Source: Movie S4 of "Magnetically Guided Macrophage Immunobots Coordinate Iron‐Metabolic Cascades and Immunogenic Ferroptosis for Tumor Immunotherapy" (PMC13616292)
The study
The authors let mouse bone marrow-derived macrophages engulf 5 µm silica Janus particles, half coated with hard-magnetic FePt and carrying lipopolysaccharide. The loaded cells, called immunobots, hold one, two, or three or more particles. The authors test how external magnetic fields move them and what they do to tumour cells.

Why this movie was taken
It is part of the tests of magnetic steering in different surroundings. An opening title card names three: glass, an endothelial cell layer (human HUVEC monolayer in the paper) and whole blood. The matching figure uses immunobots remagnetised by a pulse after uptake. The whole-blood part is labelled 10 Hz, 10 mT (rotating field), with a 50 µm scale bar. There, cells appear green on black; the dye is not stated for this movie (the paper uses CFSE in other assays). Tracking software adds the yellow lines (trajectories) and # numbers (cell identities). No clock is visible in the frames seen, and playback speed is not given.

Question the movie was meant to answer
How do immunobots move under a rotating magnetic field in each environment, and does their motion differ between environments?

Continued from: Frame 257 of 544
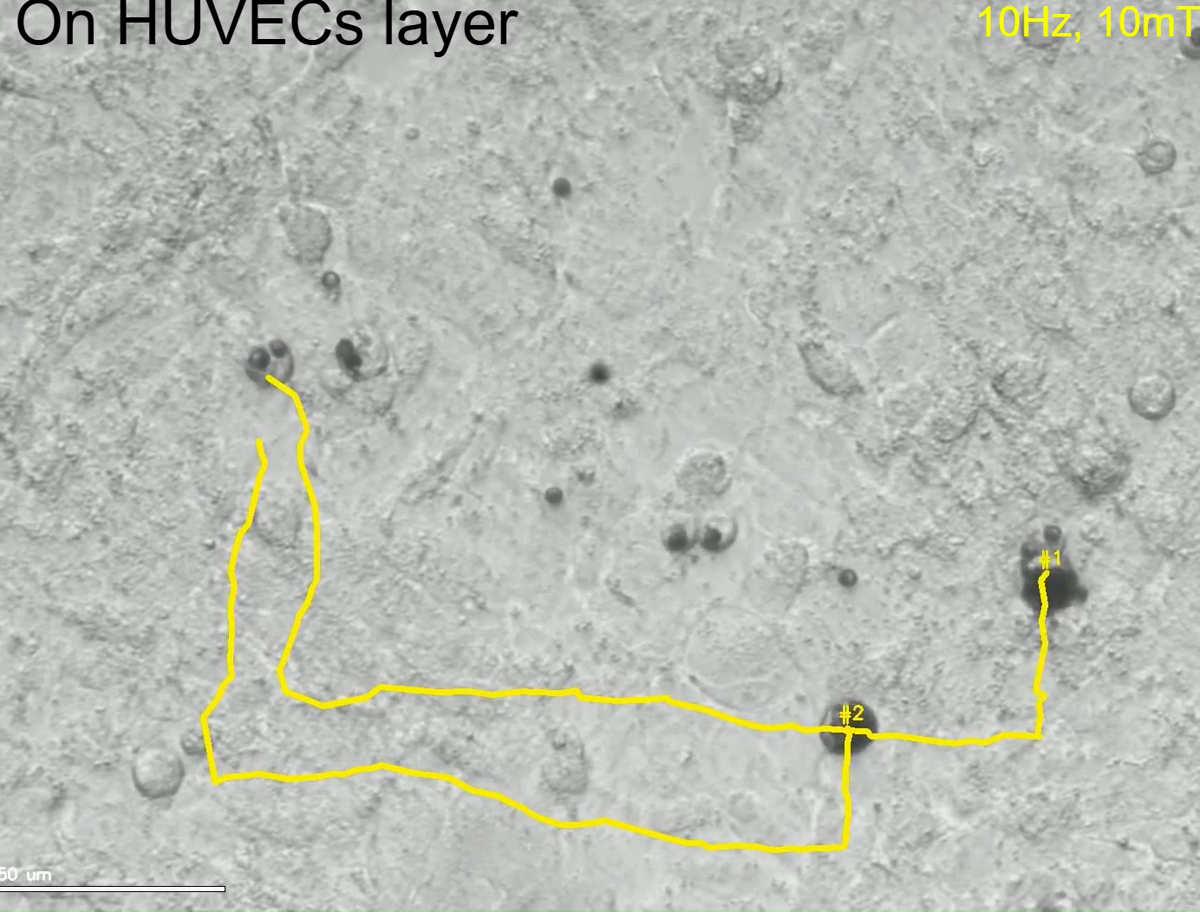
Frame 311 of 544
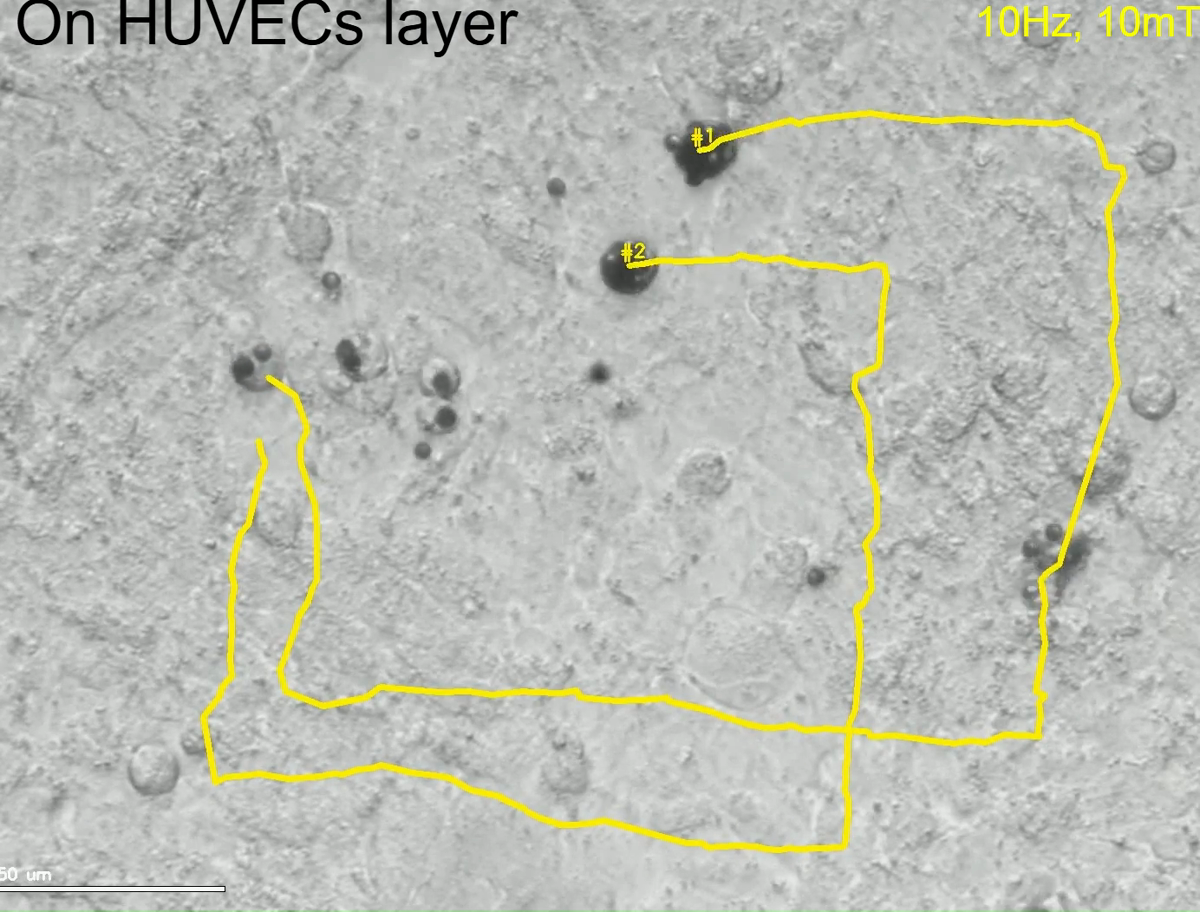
The endothelial surface hinders rolling without stopping it for good. Heavily loaded #1 rolls past the nearly stationary macrophage, overlapping it for a few frames, then blurs over a rounded, granular cell before regaining focus beyond it. It probably climbs over that cell, which stays in place. Next it stalls for about ten frames beside a smooth, round cell, moving under 3 µm while #2 advances about 30 µm, then runs on. The field is therefore still driving, and local contact probably holds #1. Cell-free single rollers similarly stick around endothelial nuclei (PMC8020797).

All the mobile bodies obey another shared 90° turn, nearly closing the box. #1 covers about 190 µm and #2 about 160; #2 makes a small sideways detour at another raised cell. An untracked dark cluster makes the same turn before reaching the macrophage that #1 passed.

The joined pair slips past its obstacle and covers about 70 µm, again pivoting to keep its long axis across the path. A loose particle travels about 50 µm and ends beside it, perhaps drawn by magnetic attraction.

The two-particle macrophage near the start shifts only about 4 µm, consistent with firmer adhesion or a weak moment. The endothelial layer shows no visible tearing.

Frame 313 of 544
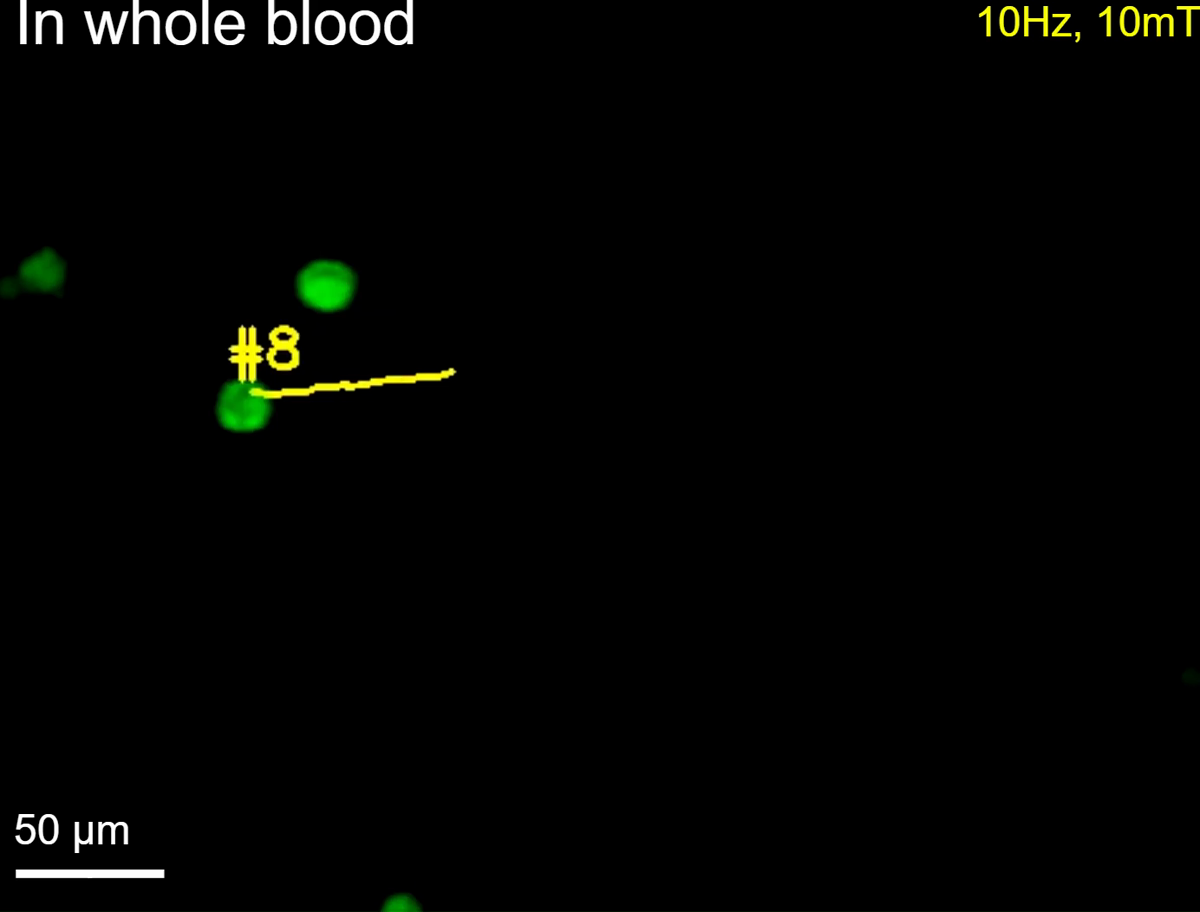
The system is now a different set of immunobots in whole blood, where a rolling macrophage would have to push through densely packed, deformable red cells in a more viscous fluid than before. Those red cells are unlabelled and unseen; the fluorescence shows only the stained macrophages. Their outlines are round and compact, so there is no sign of spreading.

Macrophage #8 has a nearly straight track of about 68 µm, three to four cell widths, smoother than the kinked paths on the endothelium. That fits rolling along the chamber floor while red cells yield around it, unlike raised, attached cells. Blood flow could also draw such a line, and only a shared turn or a comparison with neighbours can separate them. The track may include movement from before this view, so pace cannot be judged.

The stained cells look about 18 to 20 µm wide, larger than on the endothelium, perhaps partly from scattered light. Faint dim patches may be engulfed particles, but load cannot be counted. A dimmer cell may lie deeper, behind light-absorbing haemoglobin, or hold less dye.

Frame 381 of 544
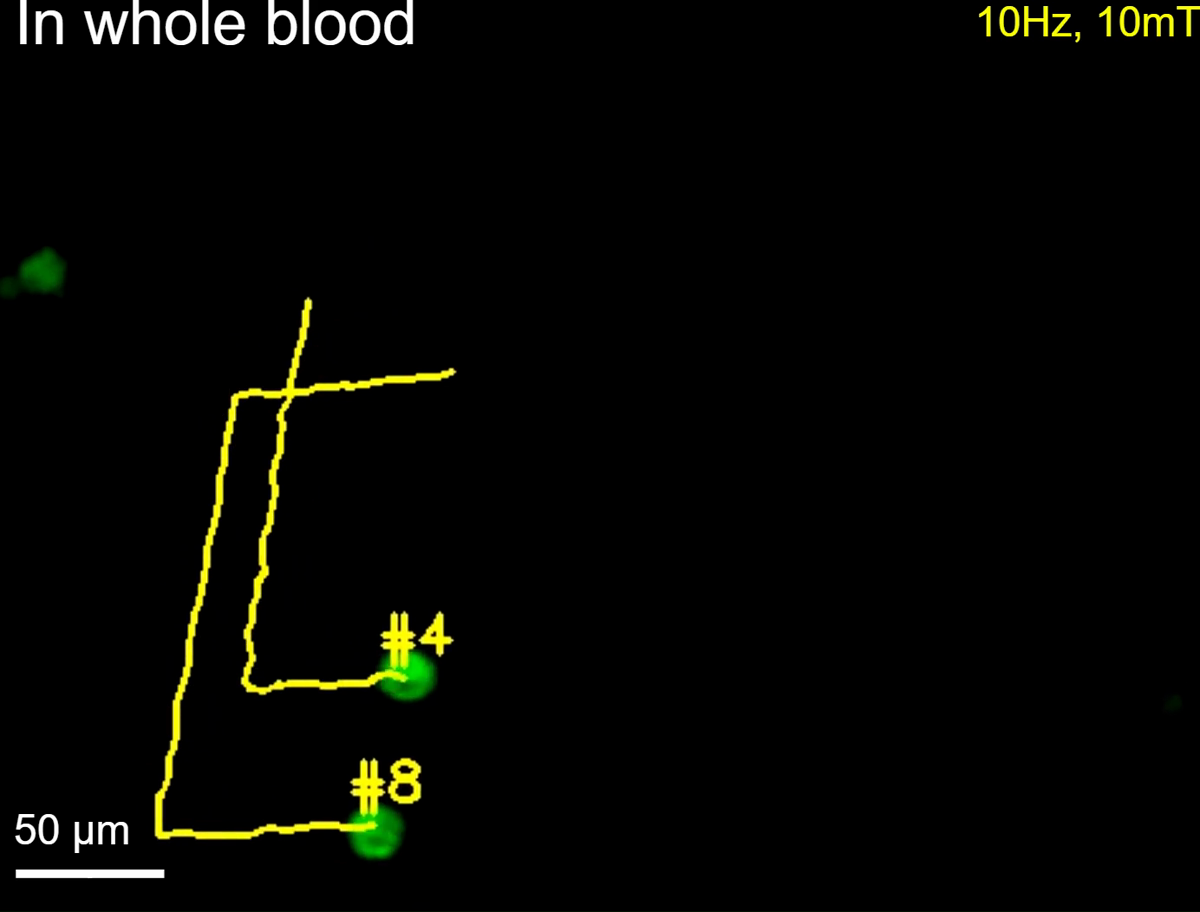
The immunobots are rolling under magnetic command in whole blood: macrophages #8 and #4 make two roughly 90° turns together, with nearly parallel paths after each. A smaller stained cell at the edge takes the first new heading too and leaves the view slowly. A dim stained cell stays put throughout; it is probably stuck or carries too little FePt. Sharp turns shared by separated cells make bulk blood flow a poor explanation.

#8 covers about 220 µm and #4 about 190. Red cells deform and are only loosely packed together, so they probably part around a rolling macrophage, though magnetic load is unknown here. Pace cannot be set against glass or endothelium, because about a third of the blood frames only repeat the one before. The two cells look similar in size, so #4's slower pace may reflect fewer or poorly aligned particles, or more slip. Its body moves smoothly along the first long leg; the small wobbles in its drawn line are tracking jitter, so they do not show jostling by red cells.

Both cells stay round, and their dim interior patches change appearance, as expected if the cargo turns with the cell, but full rotations are not resolved.

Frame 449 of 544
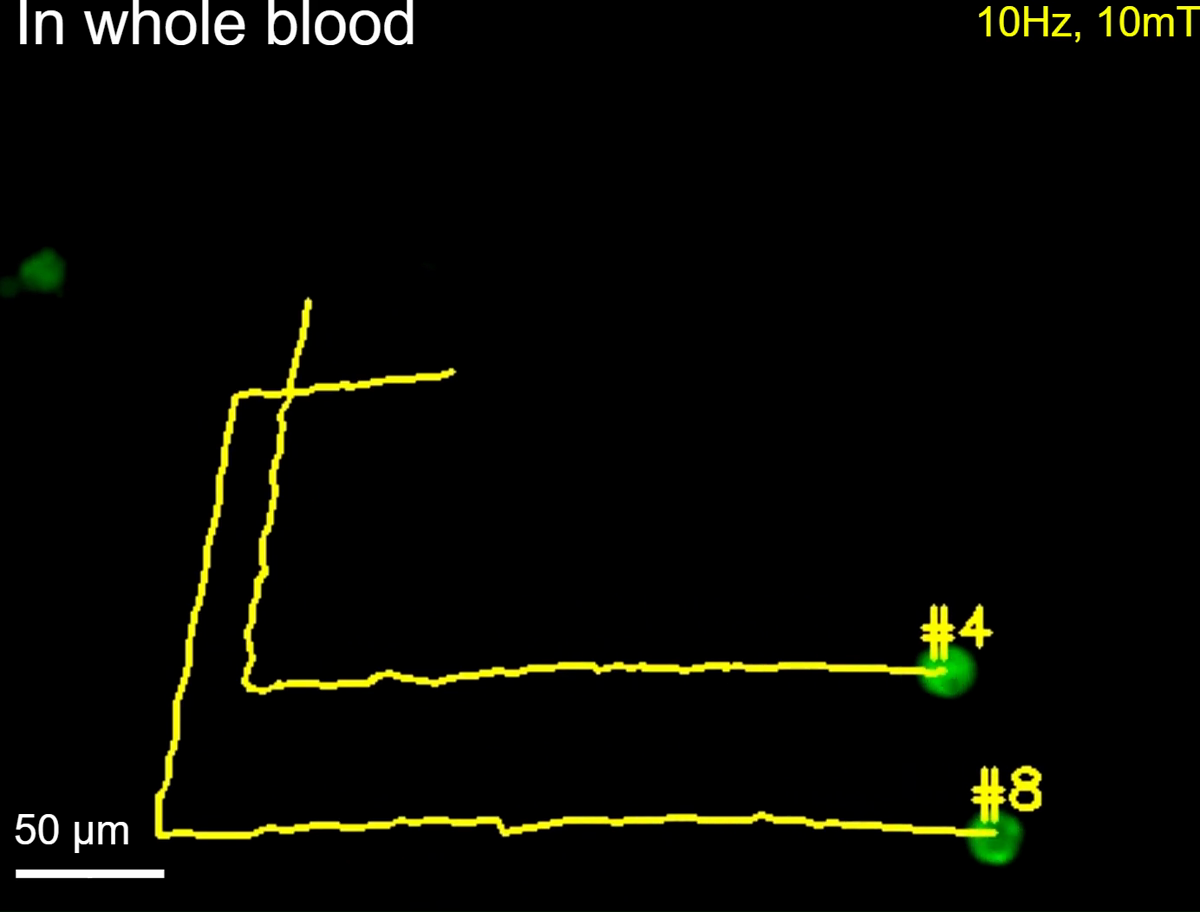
Macrophages #8 and #4 keep rolling through whole blood on one heading, at an almost unchanged pace: #8 covers about 205 to 210 µm and #4 about 180 µm, close to the last interval. Continuous motion, with no stall or detour like those on the endothelial layer, suggests that red cells yield steadily and that adhesion rarely catches these cells.

#8 starts behind #4 and overtakes it by gaining a little in almost every interval. Its advantage is about 17% on this leg but was only about 6% on the long leg before the last turn. A fixed difference in magnetic load should act on every heading, so heading-dependent slip, an uneven floor or weak residual flow may contribute. They pass about 55 µm apart without drawing together, so magnetic attraction between them is negligible at this distance.

The small sideways jog in #8's drawn path is not a movement of the cell: its outline stays on course to within about 1 µm, and the jog follows a tracking gap in which a blended image made it look elongated. The path therefore gives no sign of red cells knocking it aside. The dim cell still stays put.

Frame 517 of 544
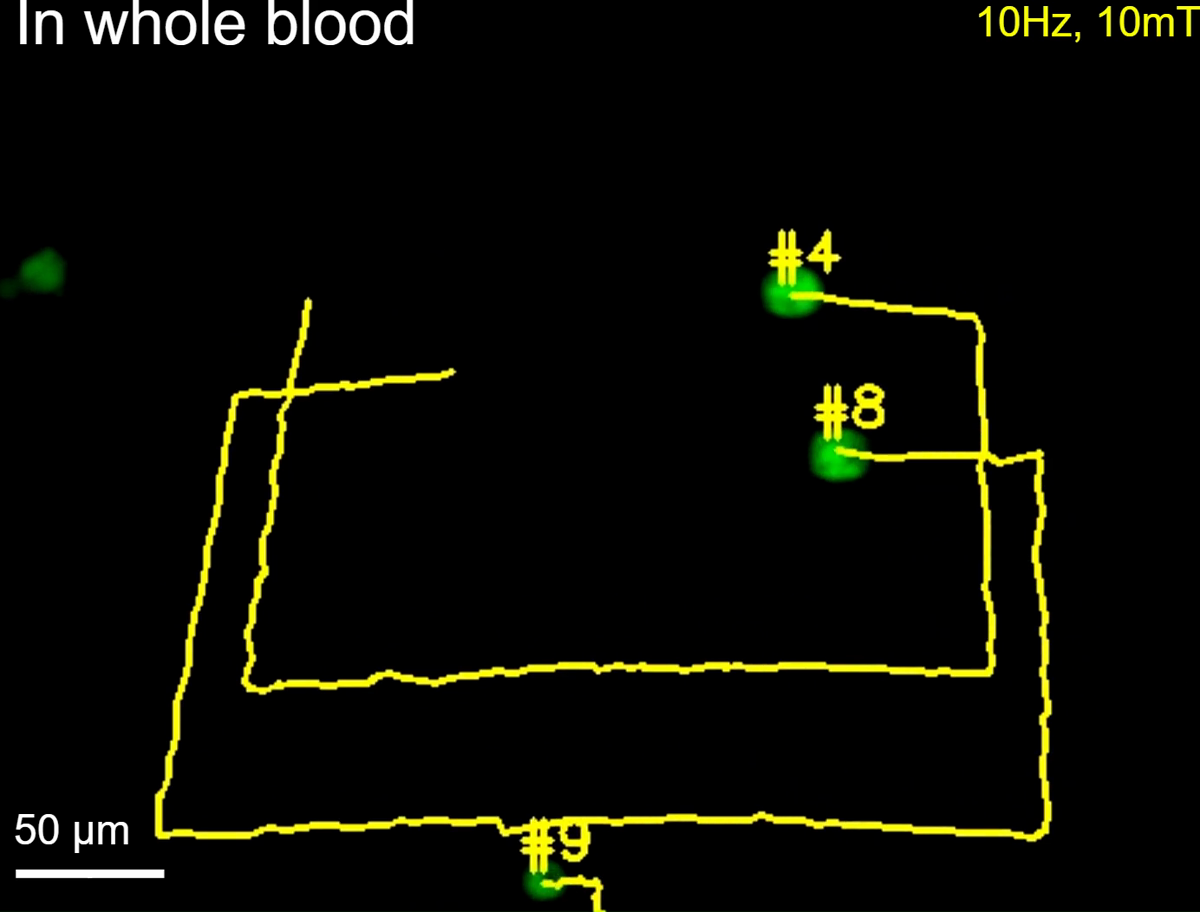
The immunobots obey two more shared turns of roughly 90° in whole blood, so the field still sets direction and returns #8 close to its first heading. A smaller stained macrophage, #9, enters and makes the second of these turns with them. It is plausibly the cell that slipped out of the same edge at the start of the blood scene: a slow roller obeying the same commands outside the view would return about this far along. The dim cell stays put.

After that turn #9 covers only about 20 µm, while #4 covers about 63 and #8 about 68. It looks about 12 µm wide against their 19, so a smaller radius alone would not explain a threefold slower pace; fewer particles, a weaker net moment or more slip probably contribute, though being dimmer it may look smaller than it is.

Over the interval #8 covers about 215 µm and #4 about 200. Between the two turns they advance equally, so #8's advantage on the previous heading has gone, and its lead has shrunk by about half. That argues further against a fixed difference in magnetic load. #8 briefly shows a dim centre, probably dye-excluding cargo. The two stay about 56 µm apart, and neither spreads or stalls.

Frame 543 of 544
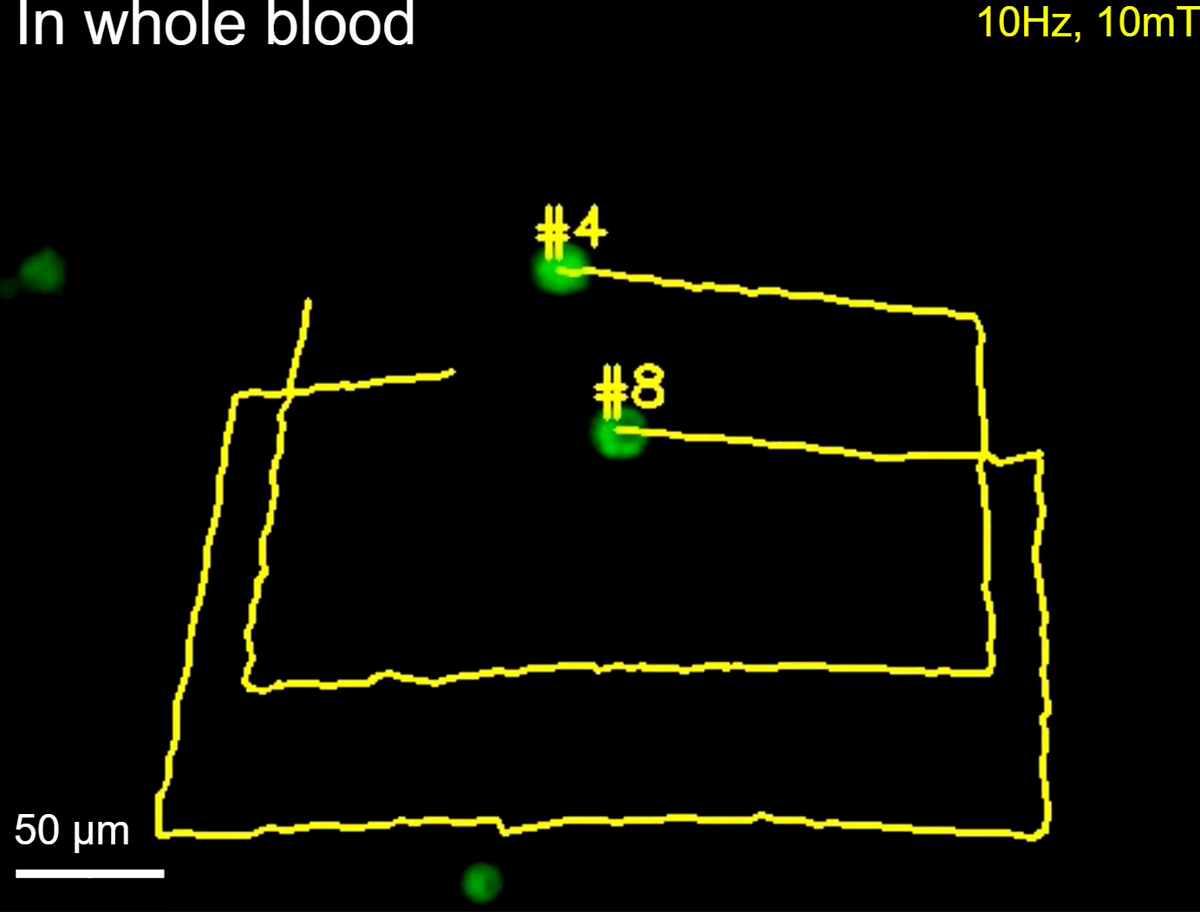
Macrophages #8 and #4 keep rolling through whole blood on their last heading, and their ranking flips slightly: #4 covers about 77 µm and #8 about 74 µm. #8 has thus been clearly faster on only one leg, so small changes in slip or local surroundings probably outweigh any fixed difference in magnetic load. #8, which ran at a different angle just after the turn, now follows #4's slant, as expected under one shared field axis.

The smaller #9 covers only about 21 µm, still steady, so its slow pace is not a stall. It briefly shows a dark centre, probably dye-excluding cargo, so weak magnetic moment or heavy slip fits better than no load. Its missing label is a tracking gap.

The dim cell still does not move. Across the movie, cells in all three settings obey sharp shared turns, but endothelium alone visibly adds stalls and detours. Pace cannot be compared: about a third of the blood frames are repeats, frame timing on glass is uneven, and the cells and loads differ.

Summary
Macrophages that have engulfed FePt-capped particles are turned by the rotating field. Their cargo appears mechanically coupled to the cell, probably through phagosome and cytoskeleton, so torque on the caps rolls the whole body along a surface. Shared sharp turns argue against self-directed crawling, and stationary landmarks argue against drift.

No clock is shown, so times are frame numbers. On glass (89–188), four immunobots make four shared turns of about 90°. Multi-lobed #1 rolls about its long axis, repeatedly shows the same faces and pivots at turns as one unit, but turning outpaces travel, indicating heavy slip. On the endothelial layer (189–311), heavily loaded #1 and #2 roll through three shared turns; #1 passes one loaded macrophage, apparently climbs a granular cell, then stalls for about ten frames beside a smooth round cell before running on. Lightly loaded cells lag, and one barely moves. In blood (313–543), compact #8 and #4 cross steadily through shared turns, while smaller #9 is much slower and a dim cell stays put.

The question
The movie answers partly. In all three settings immunobots move together along nearly straight legs and turn about 90° together, which fits magnetically driven rolling (glass 99, 125, 158, 188; endothelium 257–311; blood 313–381, 449–517). Rolling itself is best supported on glass (89–129); in blood full rotations are unresolved.

Motion does differ: endothelium adds stalls and detours (257, 270–279), while blood paths are continuous, their small drawn wobbles being largely tracking jitter (341–361, 393–400). Whether any environment slows the cells cannot be judged. The fastest cover roughly 3–4 µm per displayed frame everywhere, but about a third of the blood frames are repeats, glass frames are unevenly spaced, playback speed is unstated, and each setting has different cells and loads.

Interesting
1. On endothelium, a macrophage holding two particles barely moves while heavily loaded bodies roll past (257, 311). Adhesion may set a torque threshold that few particles cannot exceed. Moderate confidence in the difference, low in the cause. Test by counting particles, measuring moments, and blocking integrins or endothelial ICAM-1/VCAM-1.

2. Immunobot #1 on endothelium appears to climb over a rounded cell, which stays in place (263–267), then stalls beside another raised cell while #2 keeps moving (270–279). Cell-free single rollers also stick around endothelial nuclei (PMC8020797), so topography may matter as much as adhesion. The layer shows no visible tearing, but junctions could still be harmed. High confidence in the stall, low to moderate in climbing, since only brief blur suggests it. Test with confocal imaging, VE-cadherin staining and barrier resistance before and after rolling.

3. Cluster #1 on glass, probably several joined macrophages, keeps its arrangement through repeated rolling and turns (89–188). Adhesion, shared membrane or FePt attraction between cargoes could hold it. A 5 µm particle likewise stays beside #3 across visible gaps (124–175). High confidence in cohesion, low in mechanism. Test with membrane dyes and demagnetised particles. #3's opening loop (128) may be clustered particles, so cell content needs checking too.

